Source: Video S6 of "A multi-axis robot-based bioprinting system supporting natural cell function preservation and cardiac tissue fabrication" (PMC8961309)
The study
The authors turn a six-axis robotic arm into a bioprinter, deposit cells under an oil bath onto tubular scaffolds, replace the oil with culture medium, and examine how the printed cells behave during culture.

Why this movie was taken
It belongs to the tests of cardiomyocytes printed alone, without endothelial cells. The cardiomyocytes were differentiated from human embryonic stem cells (H9) and carry tdTomato (red), which marks the cells and is not an activity reporter. They were printed on a Matrigel-coated tubular scaffold of electrospun poly-L-lactic acid and kept in normal cardiomyocyte medium. The file opens with a title card; the recording is a single live fluorescence view on post-printing day 10. The label "Tubular scaffold" lies above the red signal and a white dotted line runs along its lower side; what the line marks is not stated. Scale bar 50 µm. No clock is visible in the frames supplied; frame interval and playback speed are not given. About half of the 352 frames are repeats.

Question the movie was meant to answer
Does the printed cardiomyocyte layer show any mechanical activity ten days after printing, and if so, where and with what timing?

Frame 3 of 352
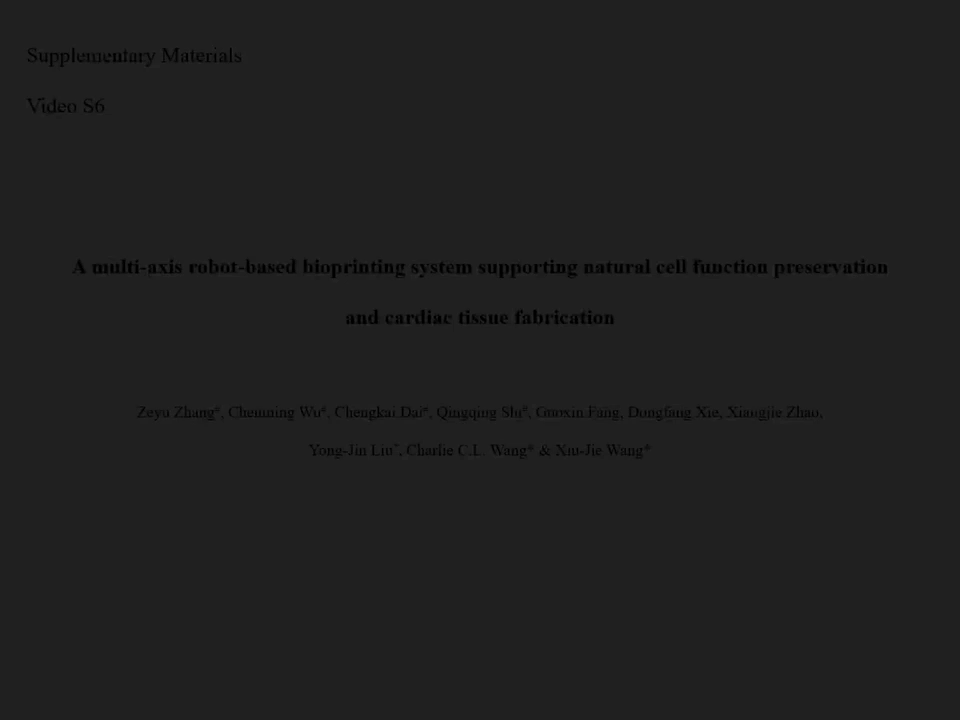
The system is a layer of human cardiomyocytes, differentiated from H9 embryonic stem cells and printed without endothelial partners onto a tube of electrospun poly-L-lactic acid. The Matrigel coating supplies laminin and collagen IV, which the cells can grip through integrins, so that their myofibrils have something to pull against.

In stem-cell-derived cardiomyocytes generally, immature pacemaker-like currents depolarise the membrane without a nerve or electrode. Calcium enters through L-type channels, the sarcoplasmic reticulum releases more, and the sarcomeres shorten until calcium is pumped away again. Gap junctions carry the depolarisation to neighbours, so a connected layer beats together, whereas isolated islands keep their own rhythms.

The recording asks whether cells that went through printing and an oil bath can do this on day 10. tdTomato fills the cells regardless of calcium or voltage, so contraction must be read from labelled cells shifting and returning; a brightness change alone would not show excitation. Repeated displacement would indicate beating, and its timing across the layer would suggest how well the cells are coupled, although stiff fibres or passive tugging by neighbours could mask or mimic local activity.

The tissue's present state is still unknown, because this frame is only the title card and shows no cells.

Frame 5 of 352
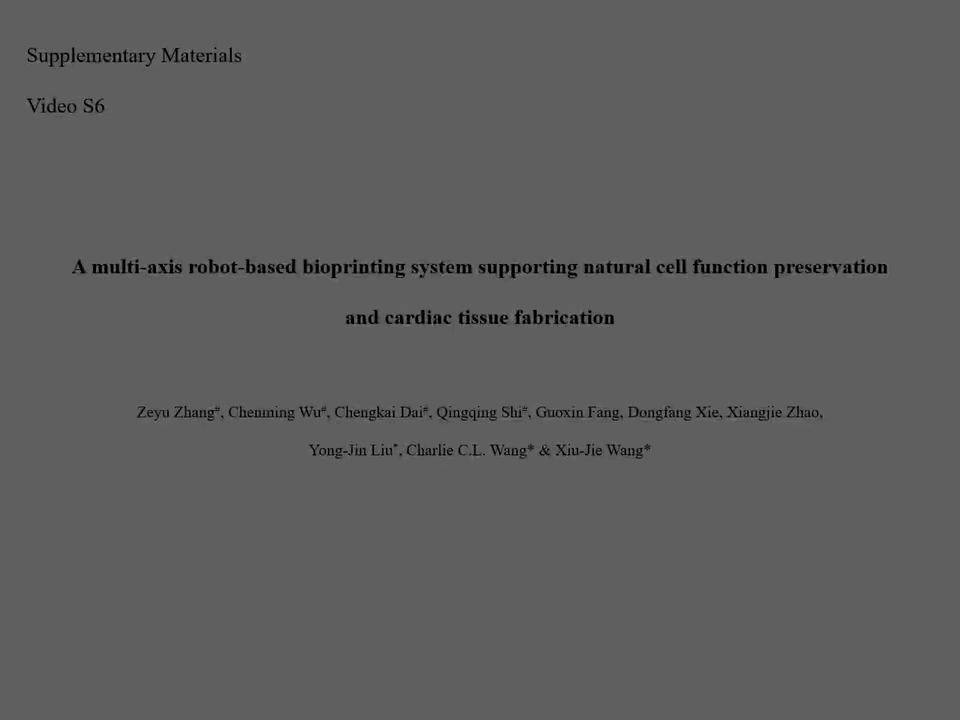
The cardiomyocytes are still out of view, so this interval says nothing about whether the printed layer is beating, resting or silent. Only the title card is fading in, and its brightening is an editing transition rather than a tdTomato signal, so it carries no information about excitation or contraction.

The title's phrase "natural cell function preservation" sets the claim to be tested. For cardiomyocytes, that function is rhythmic shortening, which needs intact membranes, calcium stores that refill, and myofibrils anchored to the matrix. Day 10 is a demanding test because cells can survive printing yet lose junctions or attachment and stop pulling. Movement that recurs in the labelled cells would support preserved contractility in this field, though without an unprinted control it could not show that the strength or rate is unchanged.

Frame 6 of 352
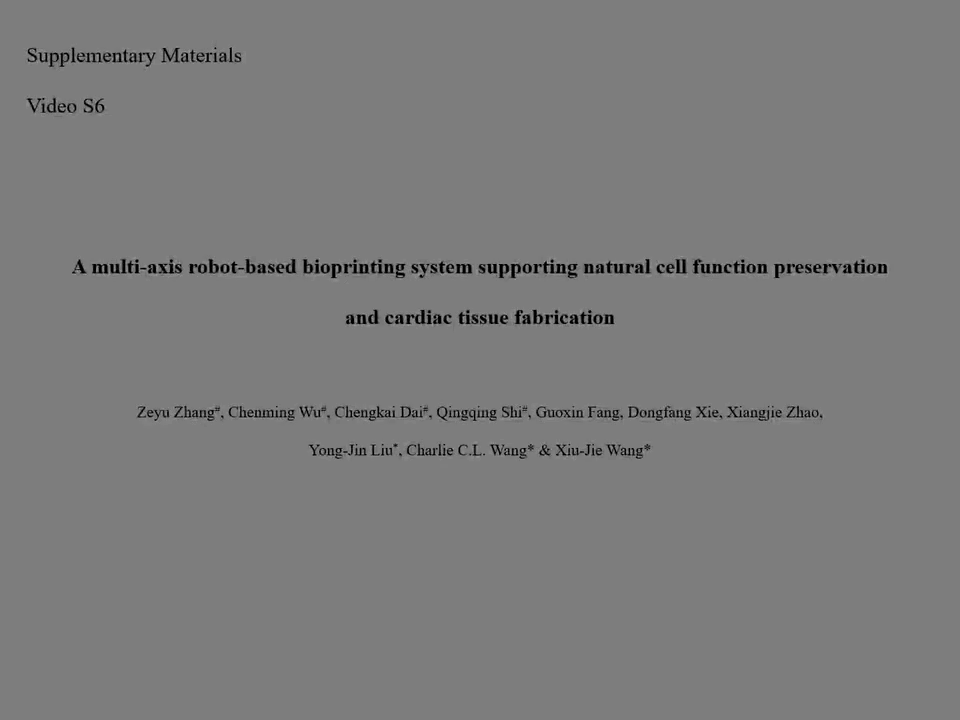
The cardiomyocytes have still not appeared, and the title card only continues to fade in, so the contractile state of the printed layer on day 10 remains unknown. The lack of visible motion here must not be read as a quiet interval between beats.

One point is worth settling before the cells come into view. Because these cells were printed without endothelial cells, any beating would have to arise without endothelial signals such as neuregulin-1 and nitric oxide, which in heart tissue generally tune cardiomyocyte survival, growth and relaxation. Those signals modulate the beat rather than start it, so cardiomyocytes alone can be expected to contract if their pacemaking, calcium handling and sarcomeres survived. Movement in this preparation would therefore point to the muscle cells' own machinery, but it could not tell us what endothelial partners would add.

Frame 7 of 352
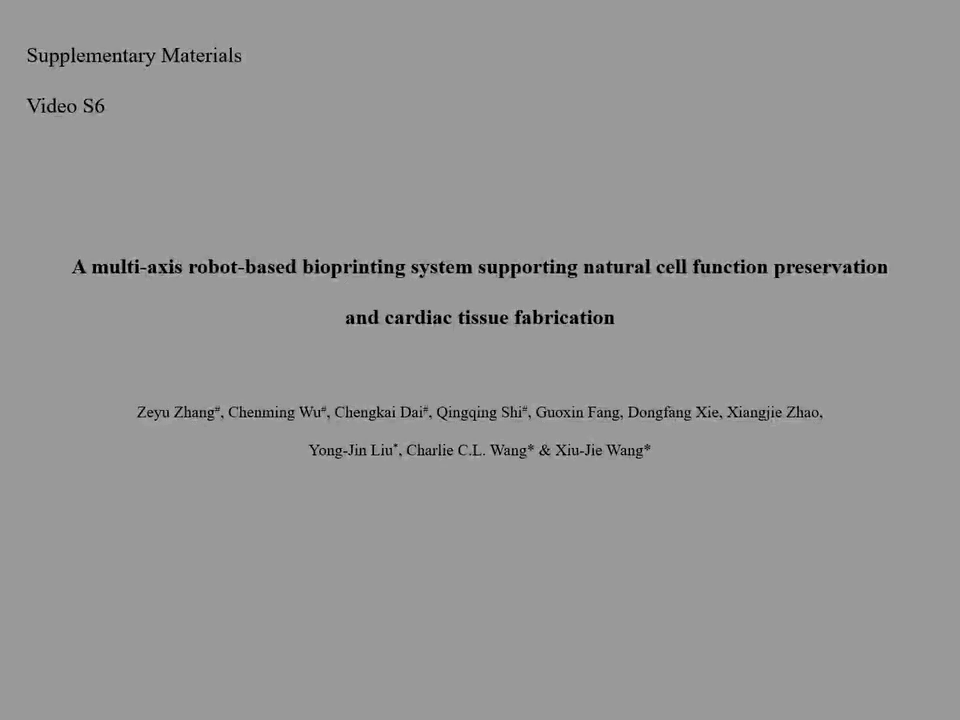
The printed cardiomyocytes are still unseen, as only the title card continues to brighten, so nothing can yet be said about whether the layer contracts on day 10.

The title's other phrase, "cardiac tissue fabrication", asks more of these cells than preserved individual function. In heart muscle generally, adherens junctions and desmosomes carry force from one cell's myofibrils to the next, while connexin channels pass the depolarising current. Enzymatic dissociation into single cells breaks these contacts, so cells printed from a suspension would have to rebuild them during culture. Ten days is probably long enough, since dissociated cardiomyocytes in other cultures often reconnect within days. Labelled cells moving together would be consistent with such rebuilding, but one active patch dragging passive neighbours could look similar. Staining for junction proteins or imaging calcium would be needed to tell these apart.

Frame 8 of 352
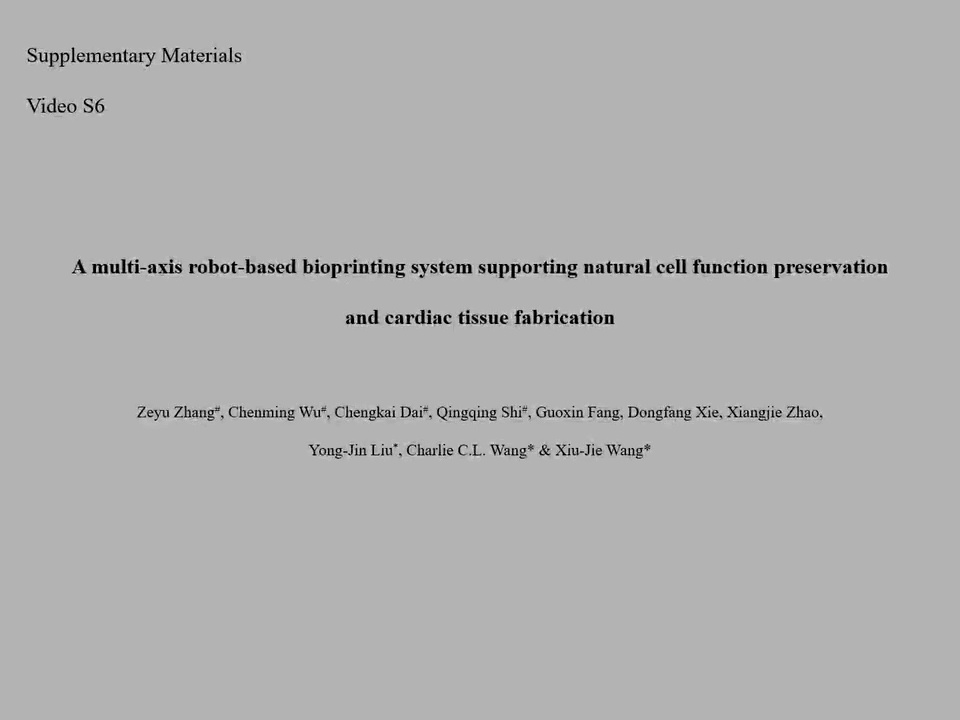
The cardiomyocytes remain out of view while the title card goes on fading in, so this interval adds nothing about whether the day-10 layer contracts.

One further point bears on how any motion should be read. In stem-cell-derived cardiomyocytes generally, myofibrils are short and poorly aligned, and the cells shorten only modestly against a stiff support. Electrospun poly-L-lactic acid fibres are much stiffer than heart muscle, so well-anchored cells may develop tension almost isometrically and move little, whereas loosely attached cells or clusters could shift further with the same force. The size of a displacement will therefore reflect attachment and scaffold stiffness as well as contractile strength. Its recurrence, with a return to the same resting position, will be the better evidence for beating, and a still region could not by itself be called dead or unexcited.

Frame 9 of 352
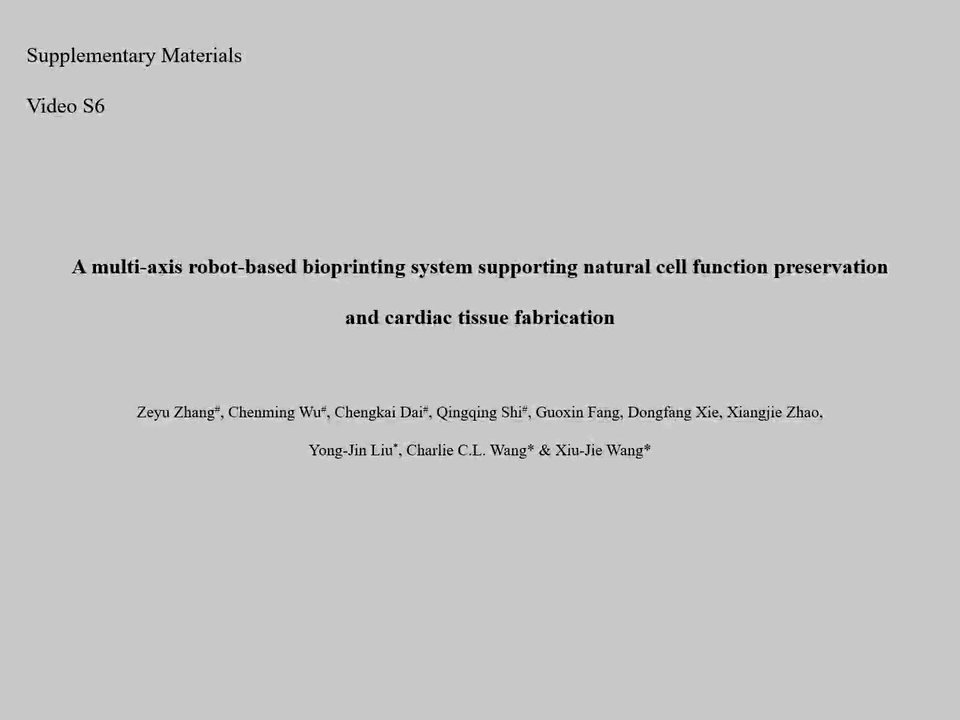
The cardiomyocytes are still not in view. Only the title card continues to brighten, so the day-10 layer's contractile state remains unknown.

Timing will need careful reading once the cells appear. In well-coupled sheets of stem-cell-derived cardiomyocytes, depolarisation generally travels at several centimetres per second or more, so it would cross a few hundred micrometres in roughly ten milliseconds or less. That is probably shorter than the interval between recorded images, which is not stated here. Cells moving in the same frame would therefore fit electrical coupling but could not reveal where the beat began. A clear, repeated lag between neighbouring patches would instead suggest slow conduction through sparse gap junctions, while a drifting lag would suggest separate pacemakers. Because many frames are repeats, an apparent pause between movements may not be a real diastolic rest.

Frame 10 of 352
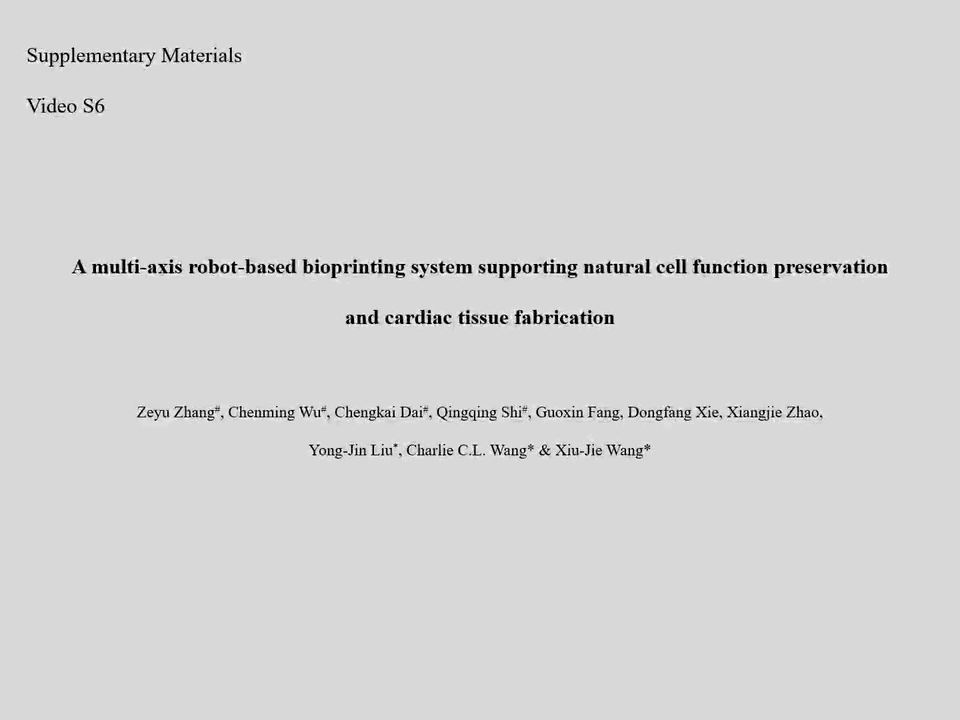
The cardiomyocytes are still hidden behind the brightening title card, so this interval shows nothing about whether the day-10 layer contracts.

Any beat rate seen later will also depend on conditions during imaging. In stem-cell-derived cardiomyocytes generally, cooling slows the pacemaker currents, the calcium pump of the sarcoplasmic reticulum and cross-bridge cycling, so a culture taken out of the incubator beats more slowly and relaxes more gradually. Strong excitation light can also generate reactive oxygen species that disturb calcium handling and make beating irregular. The recording temperature and light dose are not given here, and neither is the playback speed. A slow or uneven rhythm could therefore not be blamed on printing alone, whereas repeated contraction would still show that excitation and the sarcomeres remain linked.

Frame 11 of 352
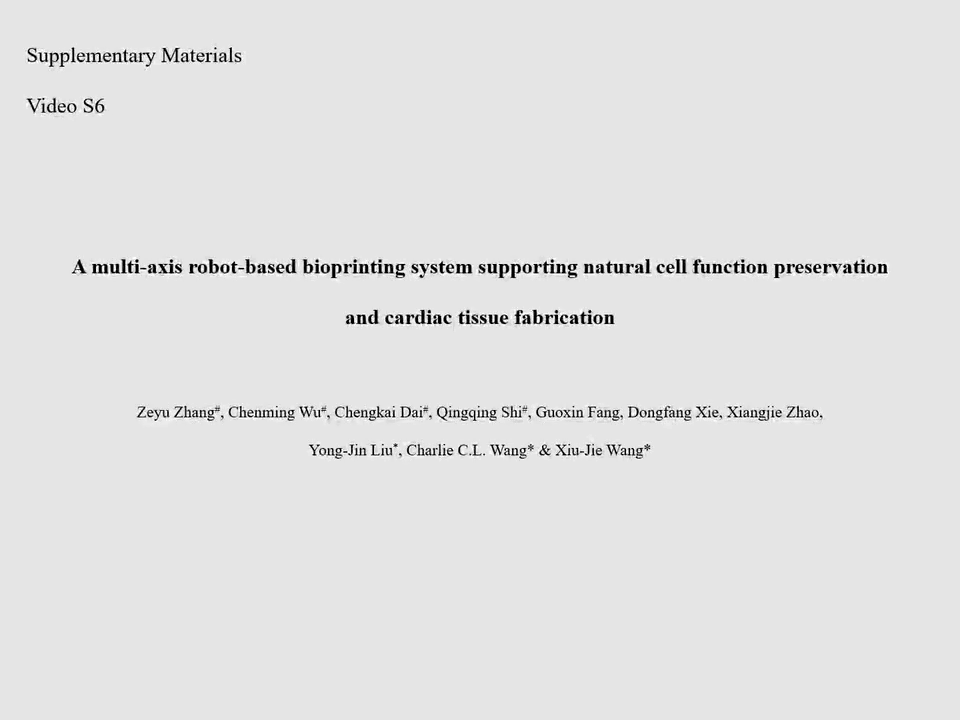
The printed cardiomyocytes are still out of view while the title card goes on brightening, so this interval gives no evidence for or against contraction on day 10.

The tube's shape adds one caution for when the cells appear. Cardiomyocytes on a curved wall can pull around the tube, along it or toward its axis, depending on how their myofibrils are oriented, and a single focal plane captures only part of that movement. A cell moving toward or away from the focal plane could make its tdTomato signal dim and recover without much sideways shift. Such a change, if it recurred along with displacement of nearby cell edges, would probably be mechanical, even though the protein itself does not respond to calcium or voltage. Apparent stillness could likewise mean that the cells shorten mainly along the line of sight.

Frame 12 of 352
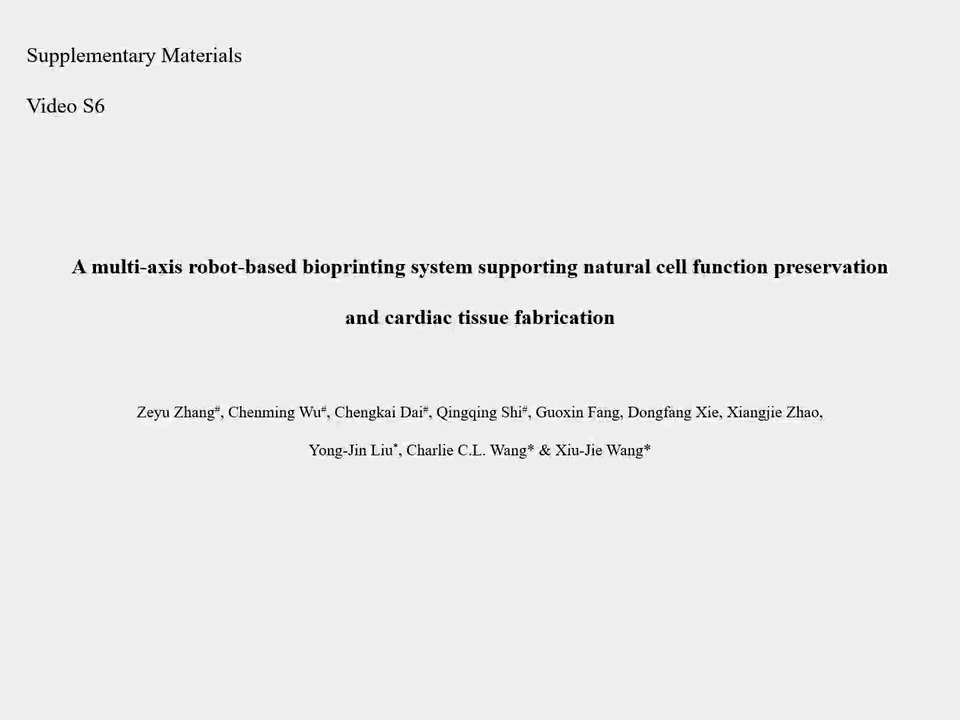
The cardiomyocytes are still not in view. The title card is a little brighter but otherwise unchanged, so the contractile state of the day-10 layer remains unknown.

Cell identity is one more thing to keep in mind when they appear. Differentiation of embryonic stem cells generally leaves some non-muscle cells, such as fibroblast-like stroma, and these can multiply over days in culture while cardiomyocytes divide little. If tdTomato is expressed from a constitutive promoter, which is not stated here, such cells would carry the label too. They lack the sarcomeres needed to beat, but they can be dragged by contracting neighbours and can separate one muscle patch from another. A labelled region that stays still might therefore be non-muscle rather than failed muscle, and staining for cardiac troponin T would be needed to decide.

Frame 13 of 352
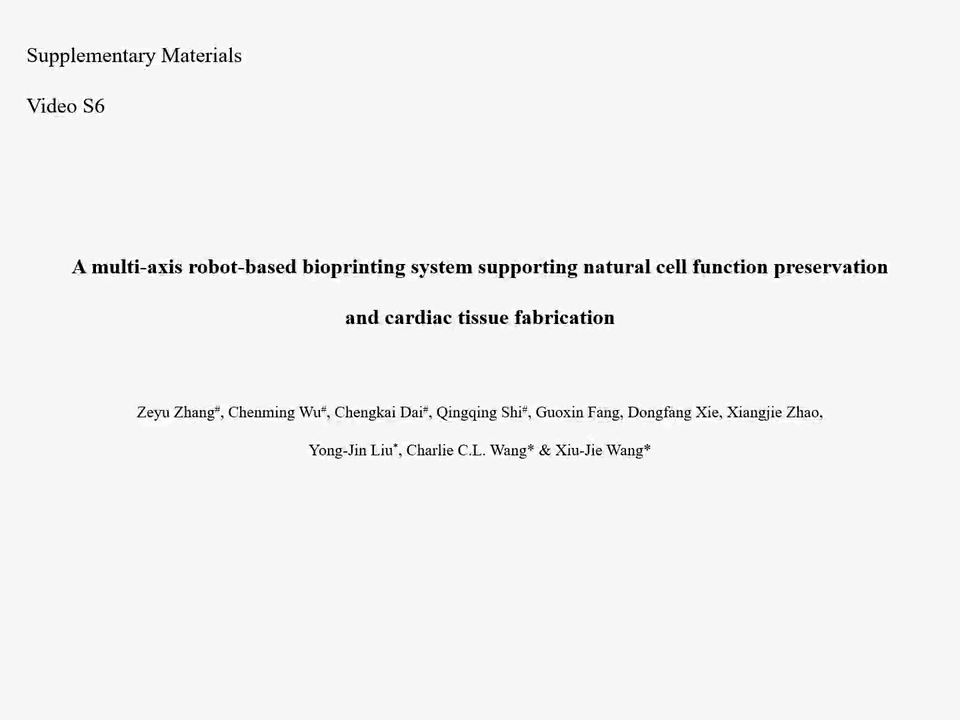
The cardiomyocytes are still out of view and only the title card has brightened slightly, so the day-10 layer's contractile state remains unknown.

Energy supply is a further condition that any beating would have to meet. In heart muscle cells generally, cross-bridge cycling, calcium reuptake into the sarcoplasmic reticulum and the sodium-potassium pump all consume ATP with every beat. Immature stem-cell-derived cardiomyocytes make much of it by glycolysis, which lets them tolerate low oxygen better than adult cells. With no perfused vessels, the printed cells depend on diffusion from the medium, which is probably adequate for a thin layer but less so inside a thick cluster. Repeated contraction with full relaxation would imply that ATP supply keeps up in those cells, whereas weak movement deep in a cluster could reflect poor supply rather than printing damage.

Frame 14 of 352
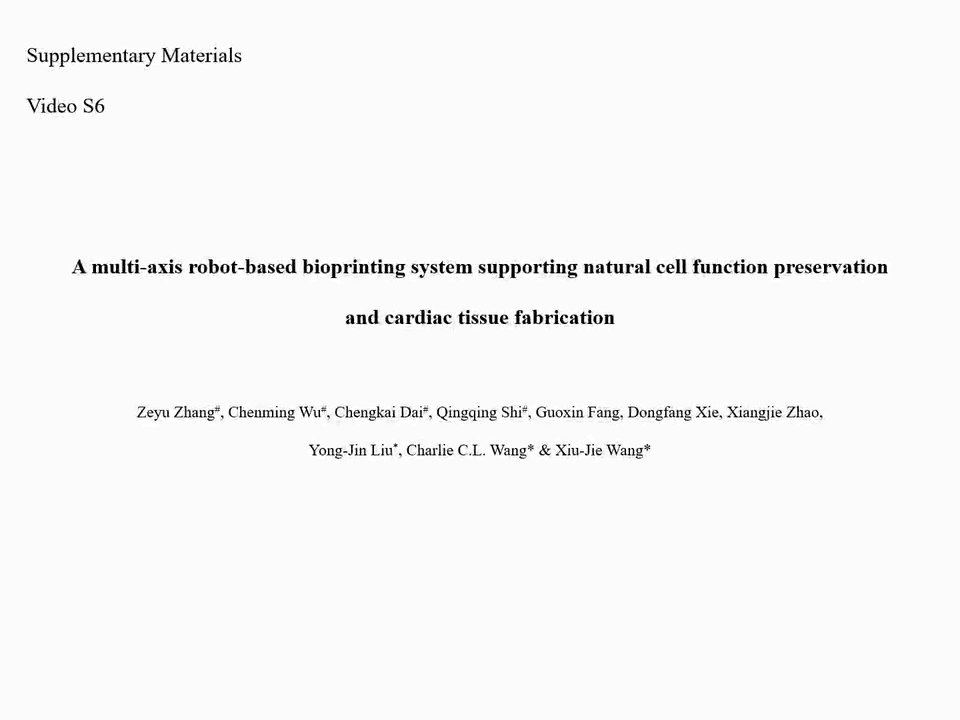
The printed cardiomyocytes have still not come into view. The title card has almost finished fading in, so the day-10 layer's contractile state is unknown.

The shape of each movement, once cells appear, could help separate beating from drift or vibration. In cardiomyocytes generally, shortening is quick because calcium release is abrupt. Relaxation is usually slower, because calcium must be pumped back into the sarcoplasmic reticulum or exported by the sodium-calcium exchanger before cross-bridges let go, and immature stem-cell-derived cells often have limited pump capacity. A fast inward pull with a slower return would therefore fit active contraction, whereas a shift of the whole field, scaffold included, would more likely be stage or fluid motion. Repeated frames and the unstated playback speed may blur this asymmetry, so its absence would not rule out beating.

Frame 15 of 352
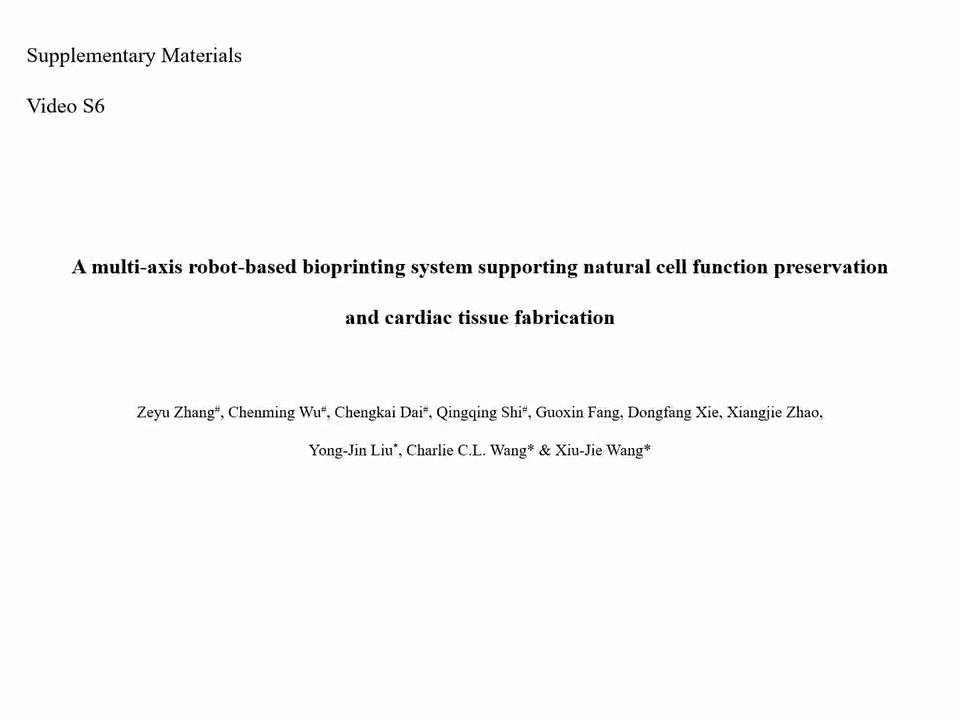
The cardiomyocytes are still not in view, and the title card is essentially unchanged, so the day-10 layer's contractile state remains unknown.

The ten-day gap also limits what any beating can say about the printing step. In cardiomyocytes generally, a membrane torn by shear lets calcium flood in. Small tears can reseal within seconds to minutes, while larger ones drive sustained contracture and death. Cells badly hurt by extrusion or by the oil bath would therefore probably have died or detached well before this recording. Contraction on day 10 would show that the survivors kept or regained excitability and working sarcomeres, but it would not reveal how many cells were lost, nor separate function that was never interrupted from function that recovered during culture.

